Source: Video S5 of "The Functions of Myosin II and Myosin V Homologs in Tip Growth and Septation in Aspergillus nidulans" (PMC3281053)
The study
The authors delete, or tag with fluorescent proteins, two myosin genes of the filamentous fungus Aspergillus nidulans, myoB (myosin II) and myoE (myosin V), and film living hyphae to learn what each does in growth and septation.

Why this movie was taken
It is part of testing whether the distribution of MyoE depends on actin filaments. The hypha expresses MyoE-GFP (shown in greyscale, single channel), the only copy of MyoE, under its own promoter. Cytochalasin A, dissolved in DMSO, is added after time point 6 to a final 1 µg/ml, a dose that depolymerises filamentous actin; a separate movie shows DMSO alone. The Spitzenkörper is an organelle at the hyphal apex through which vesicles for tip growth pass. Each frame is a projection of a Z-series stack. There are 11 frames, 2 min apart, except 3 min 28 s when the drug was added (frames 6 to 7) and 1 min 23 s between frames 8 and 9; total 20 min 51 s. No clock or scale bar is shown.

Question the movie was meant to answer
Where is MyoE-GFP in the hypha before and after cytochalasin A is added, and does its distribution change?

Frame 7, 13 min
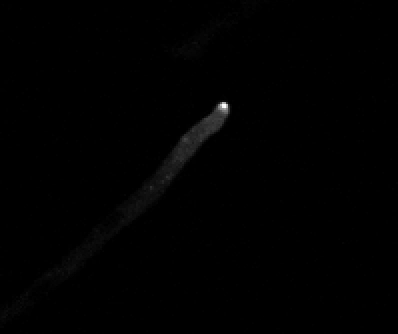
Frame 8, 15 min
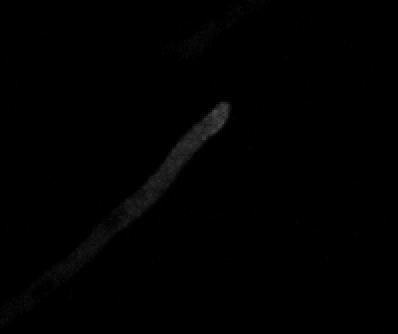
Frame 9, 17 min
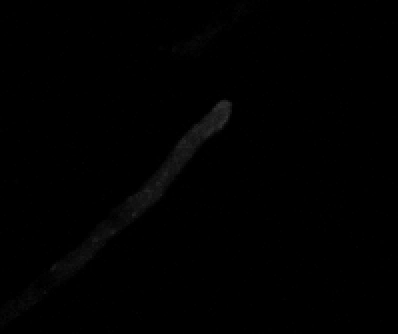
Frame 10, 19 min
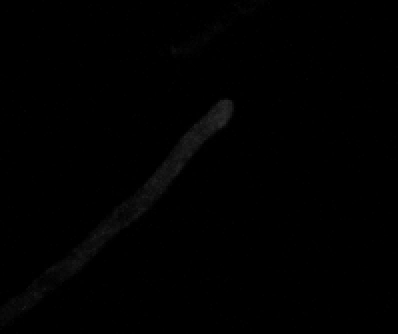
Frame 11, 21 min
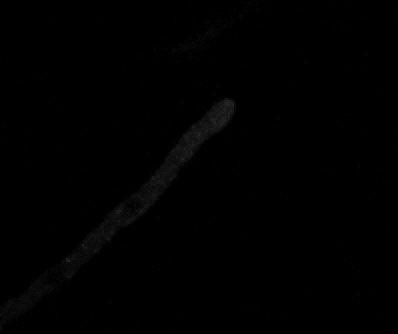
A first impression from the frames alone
Probable nuclei keep moving forward after the tip has stalled and the MyoE focus is gone. Seen: from 15 to 21 min two MyoE-poor stretches advance by roughly one hyphal width, close to the front one's pre-drug speed, while the apex gains only about a fifth of a width. The gap between the front oval and the tip therefore closes. Known: nuclear distribution in filamentous fungi is largely a microtubule and dynein process. Inference: a forward-moving system is uncoupled from tip extension and probably from filamentous actin. It is unusual because the front oval had kept an almost constant distance from the tip while the hypha grew, which suggests that normal spacing needs the tip to keep moving. The ovals could be vacuoles, and loss of actin is not shown directly.

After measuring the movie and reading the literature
Probable nuclei keep advancing after the tip stalls
In one fungal thread treated with a drug that breaks down actin filaments, two dark spots that are probably nuclei kept moving toward the tip for at least five minutes after the tip had almost stopped, whether driven or carried by flow being unresolved.

A growing Aspergillus hypha carries its nuclei forward behind the tip. This movie, made to show MyoE leaving the Spitzenkörper under cytochalasin, also shows what two probable nuclei do when the tip stops. It is one hypha; there is no nuclear, actin, microtubule or flow marker, so identity and cause are untested.

The observation holds. Two MyoE-poor ovals are the only dim stretches an unguided search finds in the shaft. Before the drug the tip moved at 6.16 px/min and the front oval at 5.33. From 15 min the tip made 0.88, the front oval 4.27 and the rear 3.10. Over 5.4 min the ovals gained 23 and 17 px, the tip 4.8, and the front gap fell from 166 to 148 px. The gap is measured inside the hypha, so stage drift cannot create it. Two qualifications: the front oval nearly paused between 13 and 15 min (2.9 px), and almost half its later gain falls in the last interval.

In the single DMSO hypha, a similar oval stays 115-129 px from the Spitzenkörper for 39 min while growth continues; the gap never closes and later widens. So closure is seen in 1 of 1 treated and 0 of 1 control hyphae.

The ovals are probably nuclei. In the histone movie, cytoplasmic GFP is about halved at nuclei; the ovals are regularly spaced and persistent. Vacuoles are not excluded.

The cause is open. An active drive, presumably microtubule-based, is my preferred reading at about 50%, because the ovals move at unequal speeds and separate by about 6 px. The measurement against it is that the tip widens: apparent volume ahead of a fixed wall point rises 13-16%, equivalent to about the front oval's whole advance, while volume ahead of the oval stays within about 6%. That is what passive carriage predicts, although the widths are threshold-dependent and a second method was inconclusive. I give flow about 38%. Independence from actin rests only on the paper's statement about the dose.

The passages of the source read and Figure 5, the only figure of this experiment, treat only the tip focus and puncta. The nearest opened paper describes nuclei dragged by cytoplasm or rerouted actively in an oomycete. What is left as new is the measured closing on a cytochalasin-stalled tip, in one hypha; older key papers were unavailable. It is a modest new case. A histone marker and a flow tracer, with and without benomyl, would decide it.

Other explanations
1. Passive flow into a widening, blunting tip (about 38% as main cause; not raised by the first reader). FOR: apparent volume ahead of a fixed wall point rises 13% and 16% (two thresholds), equivalent at the 0.3 threshold to about 25 px of shaft against the 23 px the front oval moved; volume ahead of the moving oval changes only about 4-6%; a fitted-profile version gives +17%. AGAINST: widths depend on threshold and on the fading apical focus; a check corrected for the changing shaft width leaves only about 6 px; the rear oval is slower than the front. Not excluded.
2. Vacuoles rather than nuclei (about 12%). FOR: negative contrast only. AGAINST: spacing, constant size, 21-min persistence, Video S1 match.
3. Residual actin, or incomplete drug action, sustaining the motion (about 15%, overlapping the active reading). FOR: a small focus remains in frame 7. AGAINST: gone from frame 8, and motion then continues 5.4 min.
4. Lag of a movement already under way: the movie ends 5.4 min after frame 8. The front oval was faster, not slower, at the end.
5. Drift, curvature or focus artefact (<3%) for gap closure. Gap is within the hypha; the DMSO gap survives larger stage and focus changes.

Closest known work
Nearest opened: PMC6775453 (passages), oomycete nuclei either dragged with cytoplasm or actively rerouted, active movement reduced by benomyl; it also cites A. nidulans nuclear distribution by microtubules and dynein, and Ashbya work where dynein opposes a force carrying nuclei to the tip. Same: flow against active motion. Different: another organism, no tip stalled by cytochalasin; it cites that latrunculin B does alter oomycete nuclear distribution, which runs against actin independence as a general rule.
PMC4860496 (passages): cites that A. nidulans growth stops at once when actin is disturbed and that microtubules distribute nuclei; no nuclear tracking after actin loss in the passages read.
PMC3237463 (passages): latrunculin A removes myosin V from the tip; no nuclear movement in the passages read.
PMC3281053 (source, passages): as above.
PMC13556228 (abstract only): microtubule-driven nuclei in Podospora.
PMC2262970 and PMC2794215 could not be opened.
Left as new: measured closing of the leading oval on a cytochalasin-stalled A. nidulans tip, in one hypha.

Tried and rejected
Out-of-focus neighbour hypha as stage marker: jitters by several px, and phase correlation failed, so the drift-free gap was used. DMSO hypha as a paused-tip case: it did not pause relative to the bead. Fitted-profile widths to settle passive flow: too noisy, shaft reference changes. First darkest-point trace in the DMSO movie replaced by a centroid.

